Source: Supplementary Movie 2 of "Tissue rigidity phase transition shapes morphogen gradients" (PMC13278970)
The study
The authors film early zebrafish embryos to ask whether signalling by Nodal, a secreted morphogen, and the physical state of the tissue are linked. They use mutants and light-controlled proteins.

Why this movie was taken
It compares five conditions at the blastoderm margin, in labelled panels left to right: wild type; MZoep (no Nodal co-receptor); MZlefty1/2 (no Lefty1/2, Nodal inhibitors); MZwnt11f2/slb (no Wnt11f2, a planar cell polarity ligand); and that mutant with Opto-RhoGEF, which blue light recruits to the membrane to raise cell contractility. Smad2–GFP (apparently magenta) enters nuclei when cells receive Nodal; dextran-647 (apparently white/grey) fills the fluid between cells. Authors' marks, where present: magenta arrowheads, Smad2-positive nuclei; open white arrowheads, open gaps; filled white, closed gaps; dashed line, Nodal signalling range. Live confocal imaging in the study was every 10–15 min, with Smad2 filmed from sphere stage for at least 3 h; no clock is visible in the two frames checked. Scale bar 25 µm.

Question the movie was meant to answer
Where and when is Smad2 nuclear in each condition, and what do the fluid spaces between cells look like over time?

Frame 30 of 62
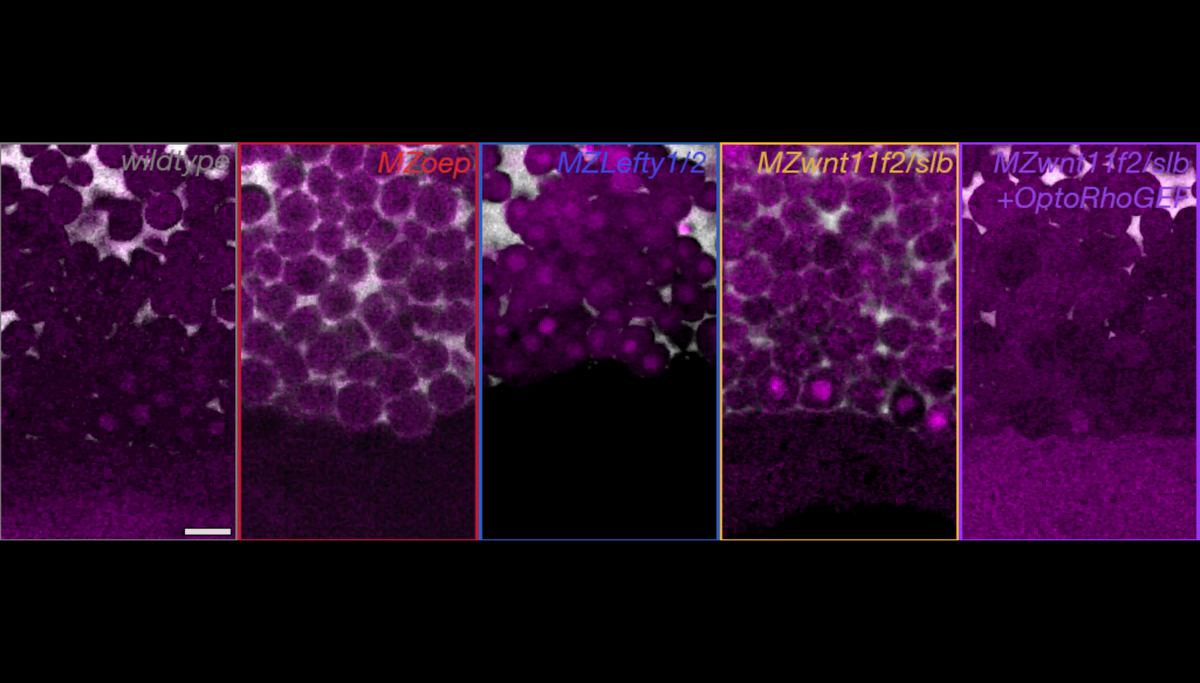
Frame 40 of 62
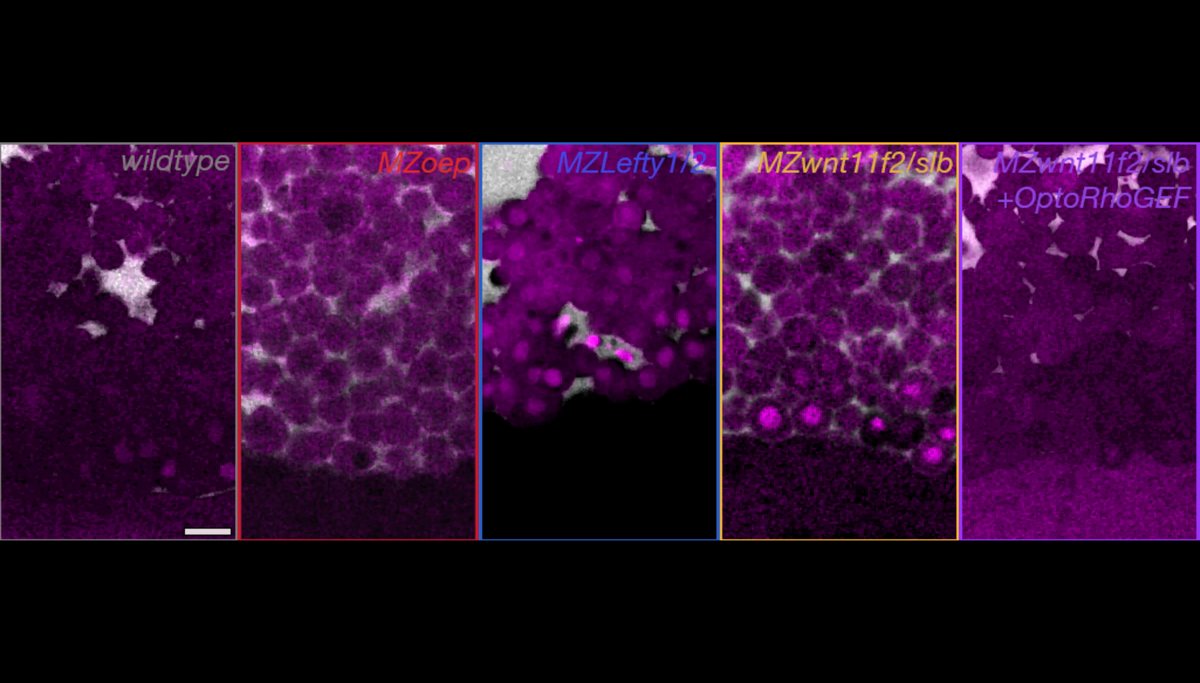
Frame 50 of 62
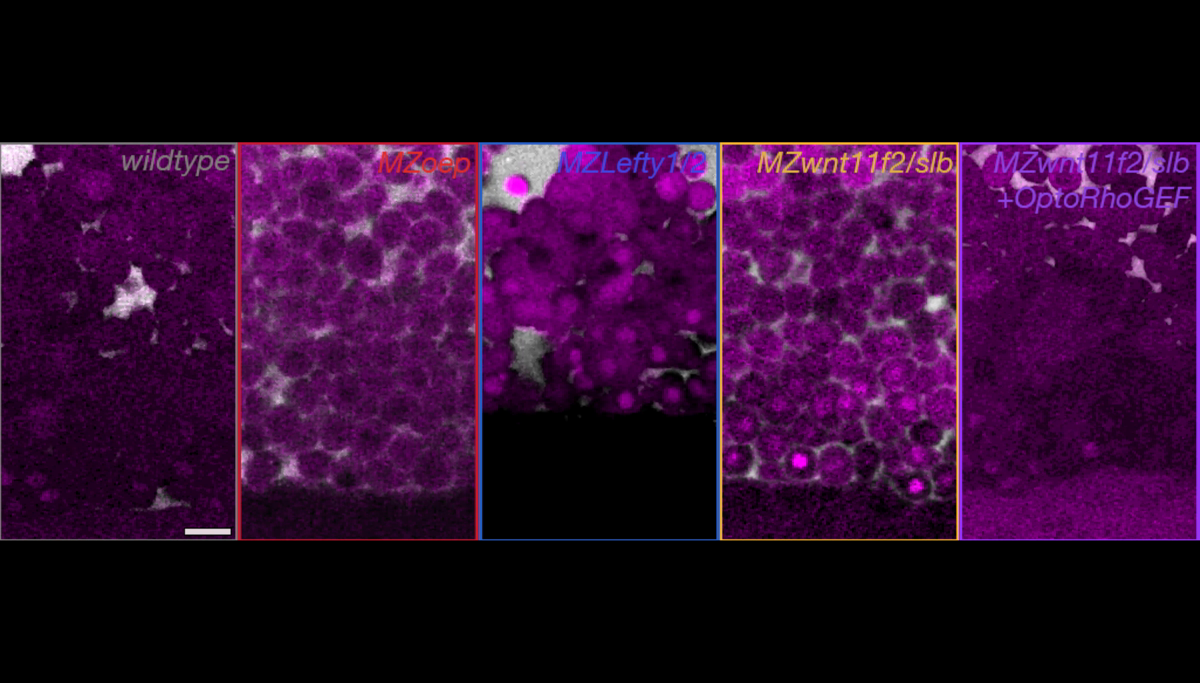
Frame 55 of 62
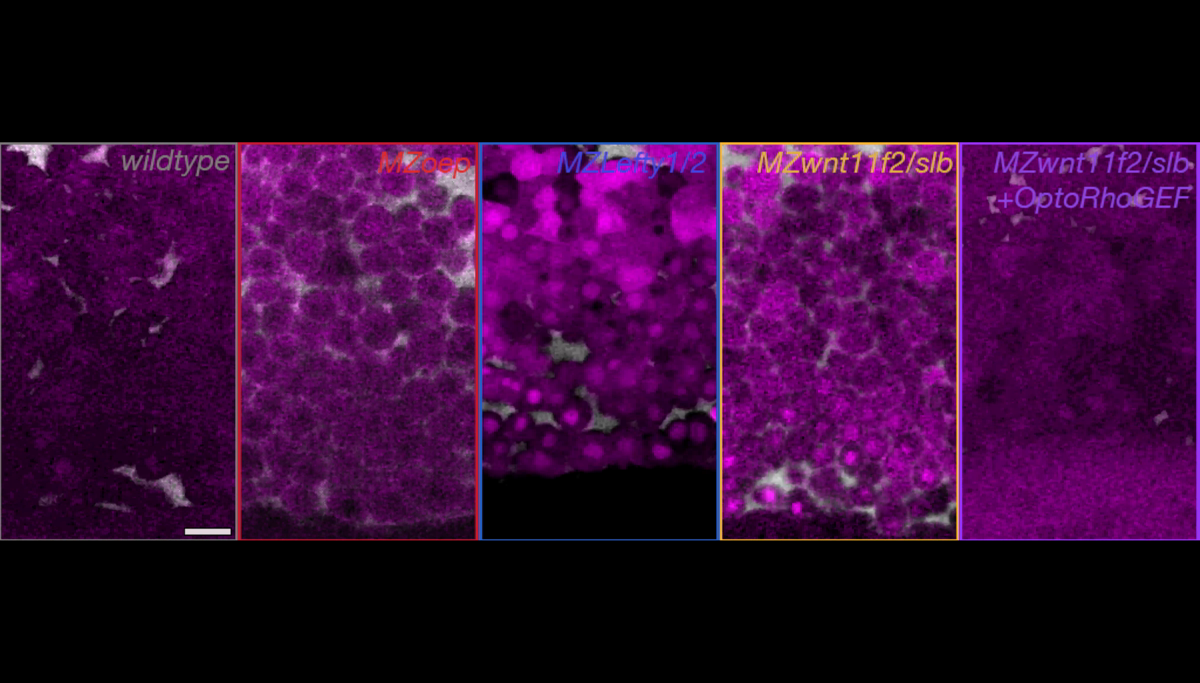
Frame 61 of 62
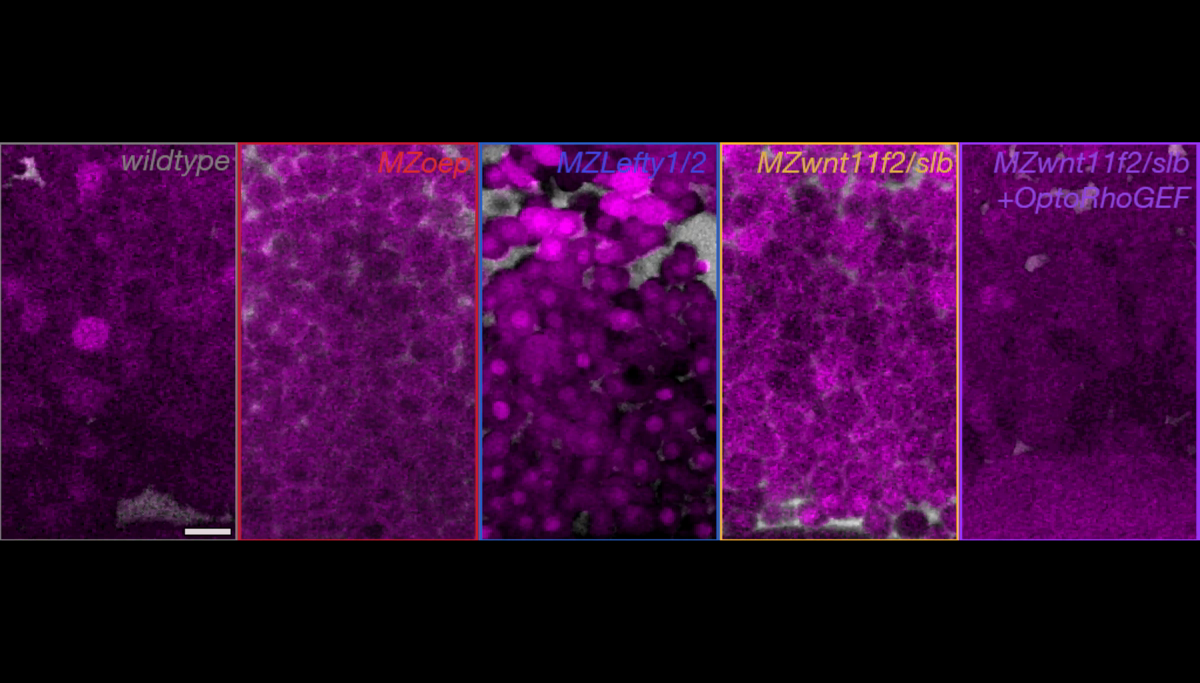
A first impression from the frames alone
Nuclear Smad2 declines late in all three Lefty-competent responding tissues, open or closed, but persists in MZlefty1/2. Seen: the MZwnt11f2/slb response shrinks from about five rows to a marginal row. Wild-type and Opto-RhoGEF nuclei also fade, although both tissues were already mostly closed. MZlefty1/2 keeps Smad2-positive nuclei over many rows. Known: Lefty is a Nodal-induced inhibitor. Inference: the retreat in the slb mutant may be delayed Lefty feedback or a stage-dependent decline, not a result of its gaps narrowing. That would split spread (possibly gap-dependent) from retreat (possibly Lefty-dependent).

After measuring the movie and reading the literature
Nodal signal fades late unless Lefty is missing
In one filmed embryo each of three zebrafish conditions that can make the inhibitor Lefty, the nuclear Nodal signal weakens by the end of the film, latest in the loosely packed wnt11f2 mutant, while the embryo without Lefty keeps it; the paper already plots this and attributes the delay to late Lefty expression.

The decisive tests, slb embryos also lacking Lefty and slb embryos whose gaps stay open late, cannot be run here. What follows is a confirmed pattern with an inferred cause.

Seen: nuclear Smad2 declines in 3 of 3 Lefty-competent responding panels and not in the single MZlefty1/2 panel, one embryo and plane each. Panels hold between updates, so frames 50-61 contain only 3-5 time points. In slb, clear spots fall from 26 (frame 43) to 19 (frame 55) to 6-7 (frames 58-60), the survivors being within about 40 um of the yolk border. Wild type goes from 14 to 3-6 and its contrast reaches the MZoep floor; Opto-RhoGEF goes from five weak spots to none. MZlefty1/2 rises from 17 to 55, and from 9.9 to 16.6 per 100 tissue rows. Measurements against: at a looser threshold slb is 23 then 22 between frames 55 and 58 before falling to 12, so nuclei first weaken; wild type rises slightly at its last points (7, 11, 13); and synthetic nuclei only 40% above background are mostly missed at every time. Wild type and rescue decline earlier than slb.

Cause, untested: delayed Lefty feedback is the best account and is the authors' own. Their curves follow 3-6 embryos per condition: wild type and rescue end near 200-240 min, slb near 300, MZlefty1/2 keeps rising. They show late lefty1 in slb.

The reader's further step, that retreat is not a result of gap narrowing, is not supported by this movie. In the slb 40-75 um band the gap fraction drops to 0.042 by frame 55, while spots go from 8 to 1 only at frame 58. Closure comes first, as a contributing cause would. Against closure, gaps beside the yolk stay open, and in the authors' plot the retreat starts while fluid fraction is rising, then completes as it falls to about 0.04. The two lines disagree, so the split between spread and retreat stays open.

Nearest earlier work opened is PMC5720593: loss of Lefty raises and widens pSmad2. It has no slb embryos. All eight source figures were opened. The other movie shows no Smad2.

Verdict: real, already plotted in Fig. 2e and explained in the source paper; low interest.

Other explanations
1. Gap closure contributes to the slb retreat, about 45% as a contributor (not exclusive of Lefty). For: in the 40-75 um band the gap fraction falls 0.195 (f41), 0.104, 0.127, 0.042 (f55), 0.054, 0.031 (f60), while spots fall only after f55 (8 to 1 to 0); whole-panel proxy 0.182 to 0.095; authors' slb fluid fraction falls to about 0.04 as the range collapses. Against: near the YSL gaps do not close (0-15 um: 0.205 at f43, 0.500 at f60, partly a cleft) and the lower 94 um as a whole stays at 0.11-0.15; in the authors' plot the first retreat, about 84 to 60 um at 140-180 min, happens while fluid rises to about 0.11; MZoep gaps close late with no Smad2 at all, so closure also occurs without this signal.
2. Stage-dependent ligand or competence loss independent of Lefty, about 20% as main cause. Against: MZlefty1/2 does not decline, but excess Nodal could mask it.
3. Plane change, internalisation, haze or scaling, about 7% for slb; perhaps 25% for wild type and Opto-RhoGEF, whose late counts are at or near the MZoep floor. Against: similar spike-in recovery and authors' multi-embryo curves.

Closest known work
PMC13278970 (source, opened): same observation and same delayed-Lefty account; it credits porosity as acting on Lefty timing, whereas the reader separates spread from retreat. PMC5720593 (opened, passages): lefty1/2 double mutants have higher, longer-range pSmad2 before and during gastrulation, and it discusses Lefty ending a signalling window; fixed embryos, no slb or gaps. PMC5791662 (opened, passages): domain size set by Ndr1/2, Lefty and miR-430; no late retreat in slb. PMC8266389 (opened, passages): wider range in lefty1/2 and MZoep; reviews relay stopped by Lefty onset; no slb. Left as new: at most the order of gap change and retreat in slb, untested.

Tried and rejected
First counts included a false row at the panel edge, removed in a check. My earlier statement that whole-panel gaps narrow in the same step as the nuclei vanish is withdrawn: most whole-panel narrowing is in the upper half, and in the 40-75 um band it precedes the loss. Haze as sole cause in slb: not favoured by spike-ins, which are however insensitive at +40%. More tissue in view as the reason for the MZlefty1/2 rise: not sufficient. The gap proxy depends on display and dextran brightness, and YSL borders for a check were set by eye.

